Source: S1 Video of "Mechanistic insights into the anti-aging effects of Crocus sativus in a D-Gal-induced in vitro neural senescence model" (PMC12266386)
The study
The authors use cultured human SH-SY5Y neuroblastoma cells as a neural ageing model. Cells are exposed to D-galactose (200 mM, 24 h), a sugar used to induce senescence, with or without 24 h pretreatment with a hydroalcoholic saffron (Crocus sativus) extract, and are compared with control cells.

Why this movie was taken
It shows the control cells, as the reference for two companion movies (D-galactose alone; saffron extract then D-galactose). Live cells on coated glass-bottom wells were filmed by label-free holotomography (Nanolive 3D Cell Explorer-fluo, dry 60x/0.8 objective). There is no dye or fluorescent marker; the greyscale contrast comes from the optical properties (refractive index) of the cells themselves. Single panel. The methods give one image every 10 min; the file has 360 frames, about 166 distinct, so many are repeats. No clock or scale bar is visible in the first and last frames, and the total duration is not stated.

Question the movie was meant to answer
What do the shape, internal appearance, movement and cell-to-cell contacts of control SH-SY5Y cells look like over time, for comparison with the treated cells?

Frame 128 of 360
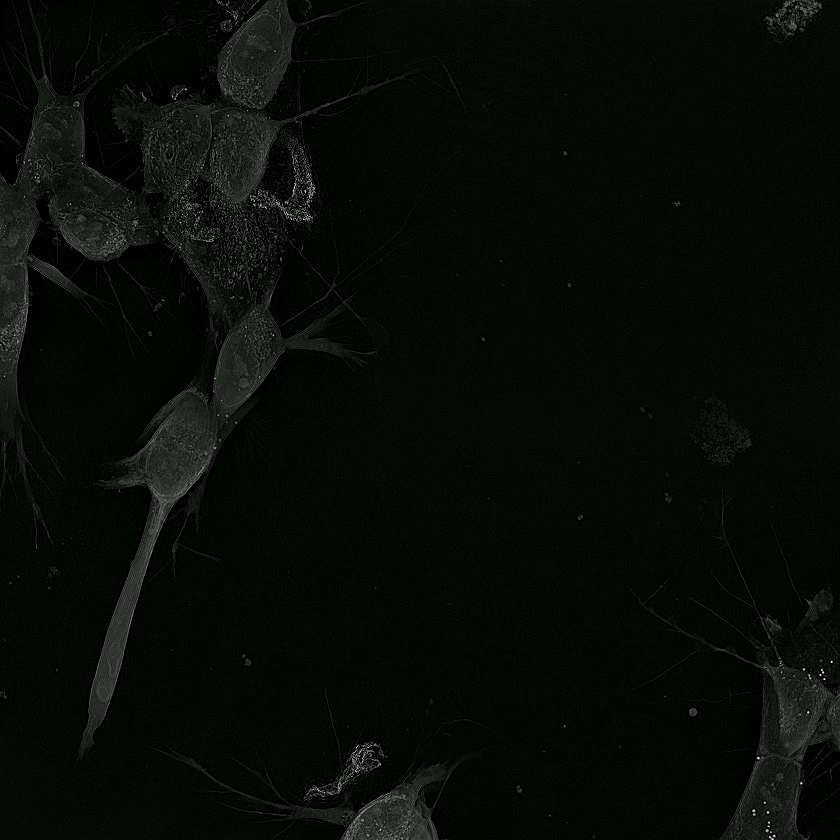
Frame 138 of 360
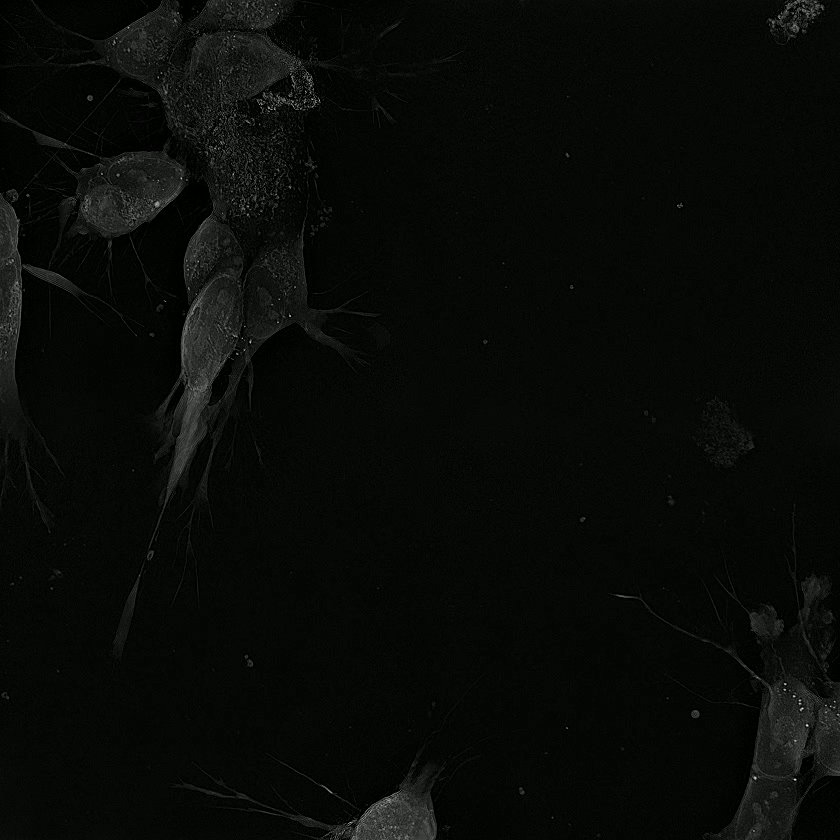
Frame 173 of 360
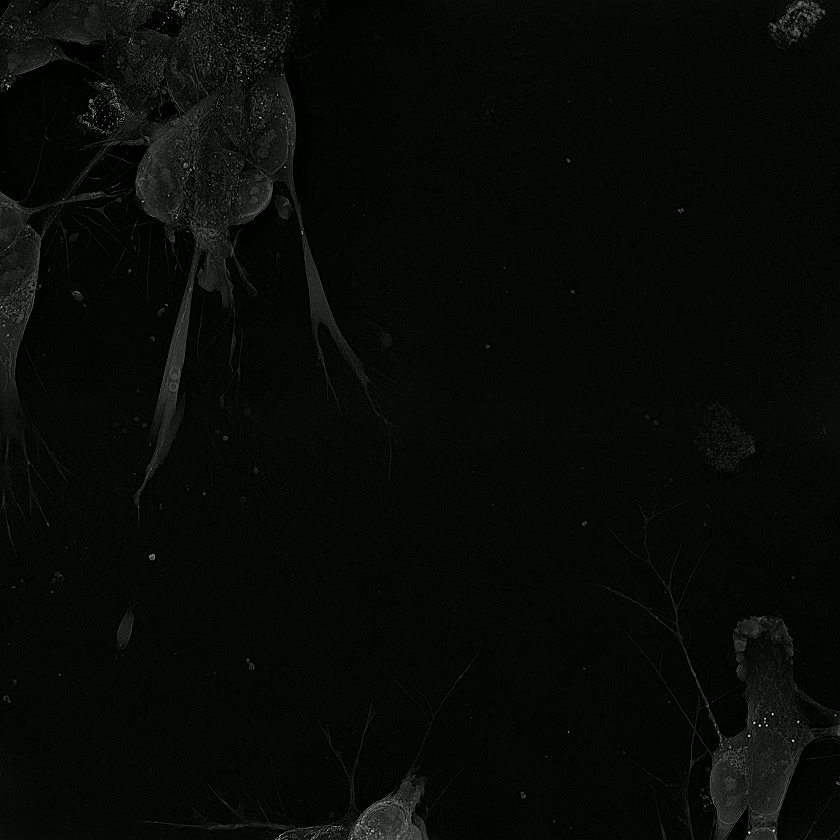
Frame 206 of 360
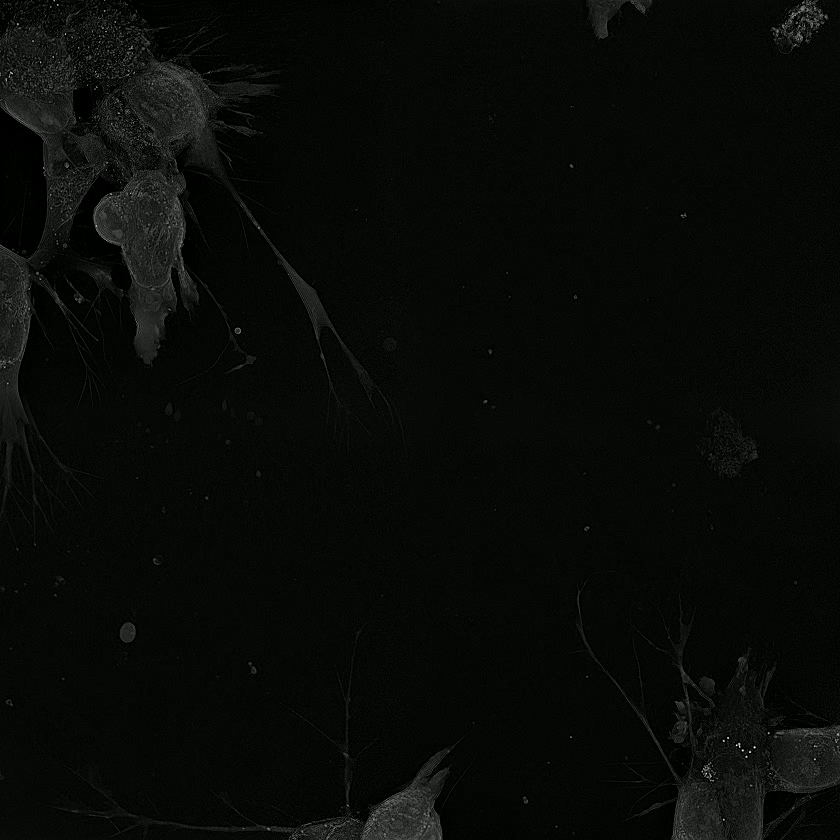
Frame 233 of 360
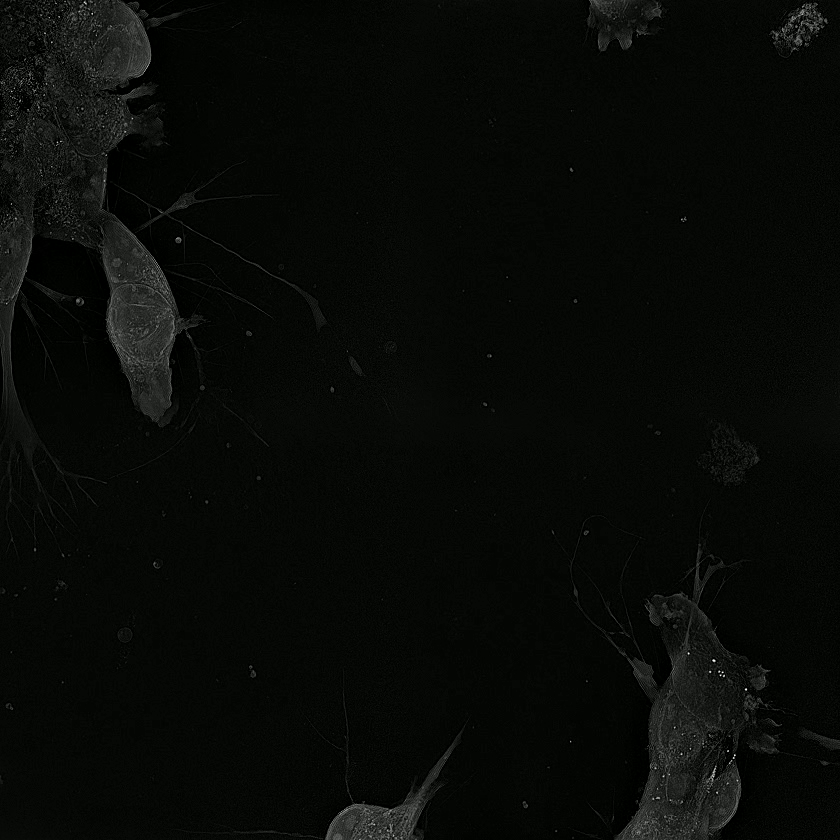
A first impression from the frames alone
Torn-off process tips survive for hours as anucleate fragments with different fates. Seen: when stems thin and part, the tips stay on the glass. The first fragment changes from a lens (about frames 143-173) to a round body (about 184-215), then fades to a faint ring by about 233. Two others near the heap, one angular and one oval, keep their place and shape from about 245 to at least 311. Another stays beside the emerged group from 346 to the end. Inference: tip adhesion outlasts stem strength, and the torn membrane reseals. Rounding may mark loss of adhesion or tension, and abrupt fading may mark rupture. Repeated shedding in controls means small refractile bodies on the glass are not by themselves a sign of damage.

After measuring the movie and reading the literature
Torn-off cell tips can last for hours
In one film of untreated neuroblastoma cells, five tip pieces tore off and stayed on the glass; four of them kept their contrast for about 3.5 to 6.5 hours, three clearly rounded up, and two then quickly faded to ghosts.

What could not be tested comes first. There is no dye, no z-stack and no second control field, so whether the torn pieces reseal, lose adhesion or leak is inference. The treated movies do not help: D-galactose cells have no long processes, and in the saffron movie the one withdrawal followed closely left only specks.

What is seen is clear. Untreated SH-SY5Y cells pull back long processes and in five cases leave a large tip piece on the glass. The movie has 144 distinct images, so 10 min each over 24 h, in agreement with Fig 4. Four of the five pieces kept their contrast for about 3.5-6.5 h after separation; the fifth came free less than an hour before the end.

The best case is the compact cell's tail. It collapses between frames 136 and 138, leaving a flat lens joined by a thread that is gone by about 151-156. Between 173 and 193 it contracts from 522 to 336 px and its contrast rises from 16 to 25 grey levels, as a flat object thickening would. From 221 to 231 it loses 85% of its signal, keeping a sharp circular edge, while the footprint beside it stays visible. A second piece, missed by the first reader, rounds at 173-178 and fades at 183-191.

The other three do not complete this course. The oval piece rounds at about 323-326 but then dwindles without a clear ghost; the angular piece is replaced within one interval by a round body that moves and is lost from view; the last is still bright when filming ends. So two of five show the full order, and one speaks against it being fixed.

Some measurements are awkward. Noise in a distant patch rises around the first piece's fading, one debris reference dips 18%, and that piece does not swell as it fades. Rounding is paired in time between pieces, and the second piece and a small bead fade almost together, so a shared trigger is possible. Some small bodies are double images and were not counted.

The source paper does not mention fragments in the passages read, and Fig 4 does not show them. The nearest known objects, migrasomes and retractosomes, are also left by withdrawing cells but arise on thin fibres. What remains new is modest: a label-free time course of torn tip pads in one control field.

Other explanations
1. Focus, display or stitching change causes the fade (0.12). For: F1 blurs at f218, noise in a distant patch rises at f221-226, double images occur elsewhere. Against: footprint speckle stays while F1 loses 85%, the edge stays sharp, F0 fades at another time when that patch is quiet.
2. The round body floated in. Under 0.03 for F0, F1, F3, F4, whose position is continuous; about 0.2 for F2, where the swap happens within one image interval.
3. A thin tether persists (0.1 for F0, F1; higher for F2, F3). For: threads at f143-148 and a filament joining F2 to F3 at f316-321. Against: none seen later around F0, F1, F4.
4. Migrasomes growing on retraction fibres: plausible for small beads; against for the large pieces, which start as flat pads of existing process and shrink.
5. A shared trigger (0.2). For: F0 and F1 both round at about f173-178, F2 and F3 at f321-326, F0 and the bead fade at f183-191. Against: no marked jump in debris position or signal at f173-178; F0 and F1 fade about 2.5 h apart.
6. Cell contact degrades the pieces: possible for F2 and F3, which neurites cross; not seen for F1.

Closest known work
Nearest opened: PMC11473597 (passages): migrasomes, about 2 um vesicles formed on retraction fibres over hours, left behind, able to leak; retractosomes, 50-250 nm, from broken fibres. Same: withdrawing cells leave membrane-bound material that outlives the link. Differs: here whole adherent tip pads are torn off, flat at first, then contracting.
PMC9023195 (passages): migrasomes are released when fibres break, then taken up or rupture, with a relatively long life. Same fates; different origin.
PMC12540046 (passages): blebbisomes, about 10 um, nucleus-free, motile, blebbing. Same: large and nucleus-free. Differs: ours were not seen to bleb at 10 min sampling and F0, F1, F3, F4 stayed in place.
PMC4552846 and PMC12341899 (abstracts only): cut or enucleated cell pieces remain active.
Left as new: a label-free time course for torn SH-SY5Y tip pads. Tearing of the rear in migrating fibroblasts is textbook knowledge, recalled and not tested. The search covered titles and abstracts of open papers only.

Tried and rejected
A first automatic spot tracker gave no output. The rerun gave 44 tracks of 12 or more images; only those checked by eye were used, since neurite crossings corrupt F2 and F3 values after about f266. Counting all small bodies was rejected because of double images. Comparing shedding between treatments was rejected: one field each, and D-Gal cells had no processes. The statement that the remaining fragments do not contradict a fixed order was withdrawn because of F3. My earlier judgement that F2 and F3 were only partly stable at f245-311 was too harsh and was corrected. Physical sizes are not given: no scale bar.

